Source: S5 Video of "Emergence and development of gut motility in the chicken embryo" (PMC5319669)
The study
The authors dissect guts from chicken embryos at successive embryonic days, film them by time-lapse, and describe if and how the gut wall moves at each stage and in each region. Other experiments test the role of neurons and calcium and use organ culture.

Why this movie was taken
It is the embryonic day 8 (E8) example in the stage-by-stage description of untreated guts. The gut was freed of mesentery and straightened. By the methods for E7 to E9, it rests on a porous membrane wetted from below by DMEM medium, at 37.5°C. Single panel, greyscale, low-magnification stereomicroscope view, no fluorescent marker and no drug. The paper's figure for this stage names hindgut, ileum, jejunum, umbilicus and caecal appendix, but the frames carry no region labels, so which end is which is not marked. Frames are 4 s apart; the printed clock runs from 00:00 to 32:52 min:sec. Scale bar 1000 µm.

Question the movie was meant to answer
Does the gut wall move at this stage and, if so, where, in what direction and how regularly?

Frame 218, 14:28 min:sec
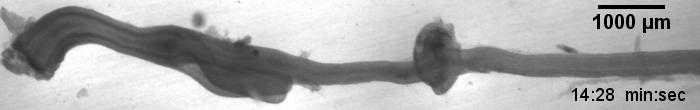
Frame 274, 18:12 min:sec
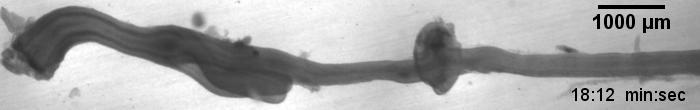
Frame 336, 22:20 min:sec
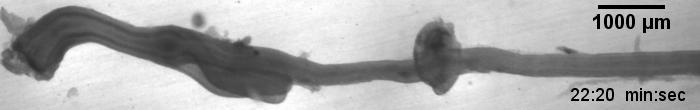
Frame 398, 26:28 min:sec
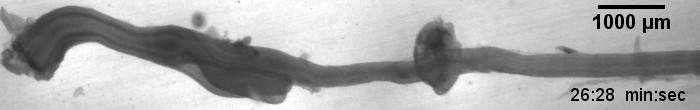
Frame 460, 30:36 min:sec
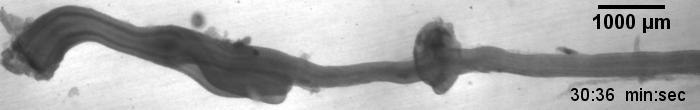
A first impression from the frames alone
Rare abrupt twitches form a second, much faster type of movement. The notes log twitches at 11:28, 16:52, 18:48, 24:16, 27:12 and 30:12, with up to almost 40 µm of movement within one 4 s step. The one at 11:28 relaxed over about 20 s. The close-up at frame 409 (27:12) agrees, showing the wall nearest the cut differently placed from frames 395 and 423. None is logged in the first 11 min, and the intervals are irregular (about 2 to 5.5 min) while hindgut waves stay near 31 s. This suggests a separate effector, perhaps cloacal muscle, or a mechanical slip after strain builds up. If it is muscle at E8, it would be an early form of the acute cloacal contractions reported in older embryos.

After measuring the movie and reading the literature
Sudden twitches at the embryonic gut's tail end
In one eight-day chick embryo gut, the last half millimetre or so of the hindgut jerked shorter 23 times in 33 minutes, each time within about four seconds, and this resembles the weak cloacal contractions already described at this age.

What cannot be settled comes first: the movie does not show how much cloaca remains on the cut end, and no drug or dissection test was possible. The cause is therefore inferred.

What is seen, in one E8 gut, is a second kind of movement at the tail end. Tracking, checked on synthetic shifts, finds 23 abrupt events in 33 min. The last ~520 µm shortens by 15-30 µm, mostly within one 4 s frame, and half recovers in about 8 s. Both sides converge while caecum and ileum stay still. Darkening starts in the same frame over about 0.7 mm and is gone by 1.1 mm. Brightness flicker falls on other frames. This is a local shortening that relaxes, not a slip of the whole specimen.

The first reader's timing is wrong. Thirteen of 23 events precede 11 min and are similar in size to the late ones. Events thin out (14, 5, 4 by thirds; p=0.002), and two of the six listed times are small shifts that reverse at once.

The events are not tightly locked to the mid-hindgut wave. A simulation shows that locking within 4 s would have been caught, but looser coupling could be missed. E8 hindgut waves travel at about 12-45 µm/s, too slow for this onset. A separate contraction near the hindgut-cloaca junction is the best reading, at about 65%.

Several measurements go against it. The other E8 gut (S7) shows only 1-3 candidates, where the main movie reduced to the same resolution still gives 21-22 of its events in small patches, though a large patch loses them. At E7, abrupt end movements coincide with the hindgut beat (r up to 0.80 at zero lag), as the paper's Fig 2 also suggests. The loose flap hardly moves, and one of 14 precursor tests was positive next to the event site. Fast distal hindgut contraction therefore keeps about 30%. The E9 gut has 16 similar events in its terminal stub; their relation to hindgut waves is unresolved (p=0.09).

The source text I read describes only hindgut waves. Its Fig 3 E8 motiligram holds uncommented near-horizontal lines at the end of the hindgut. Shikaya et al. 2022 already state that cloacal contractions are present at E8, weaker than at E12 and independent of hindgut peristalsis. What is left as new is the size, time course and falling rate in one gut. Faster films of E8 hindguts with and without cloaca would decide which tissue acts.

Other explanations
(1) Fast whole-segment contraction of the distal hindgut, the source paper's own hindgut activity with no separate effector: about 30%. For: at E7, abrupt events at the end occur at zero frame lag to hindgut patches (r 0.65, 0.80, 0.71, then 0.41 further up), E6-E7 hindgut waves reach up to about 150 µm/s, and the local precursor hint. Against: E8 hindgut waves are about 12-45 µm/s, while onset over 0.7 mm in one frame needs roughly 180 µm/s or more, and events are not tightly locked to mid-hindgut waves.
(2) Stick-slip or adhesion release: about 4%. For: events thin out as early drift slows. Against: both sides converge, 23 similar repeats, recovery, and similar events in the E9 gut.
(3) Stage jump, flicker or splice: about 1%. Against: flicker frames differ and distant gut does not jump.

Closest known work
PMC8874353 (Shikaya 2022, opened): acute cloacal contractions that pull the hindgut and give horizontal kymograph lines; at E12, 4.6 per 10 min and 95.7% coupled to hindgut waves. It states that at E8 both hindgut peristalsis and much weaker cloaca contractions are seen and occur independently (their Fig S5C and Video S6, not viewed). Same: stage, site, near-synchronous lines, no tight coupling. Different: whole cloaca kept; no E8 size, time course or rate in the passages read. PMC10245550 (2023, opened): optogenetic hindgut waves trigger cloacal contraction at E12. PMC5319669 (source, opened): hindgut waves only. Left as new: only the size, time course and falling rate in one E8 gut.

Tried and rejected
A check tracking discarded (sign error, diverged). A check returned nothing; a check replaced it. Large skew in the no-calcium clip is present over the whole specimen and was not traced further. S7 negative checked by down-sampling the main movie to S7's resolution: small patches still recover 21-22 of 23 events at 3.5 MAD (x50 gives 30 detections), but only 5-16 at 6 MAD and 2 with a large patch, so the a check negative at 6 MAD was weak; at 3.5 MAD S7 gives 3, 1 and 2, a fairer but patch-dependent negative. Pre-event precursor: 1 of 14 tests. E9 stub to mid-hindgut coupling within 12 s: 50% vs 35% by chance, p=0.09, unresolved. Frame differencing confounded by flicker.

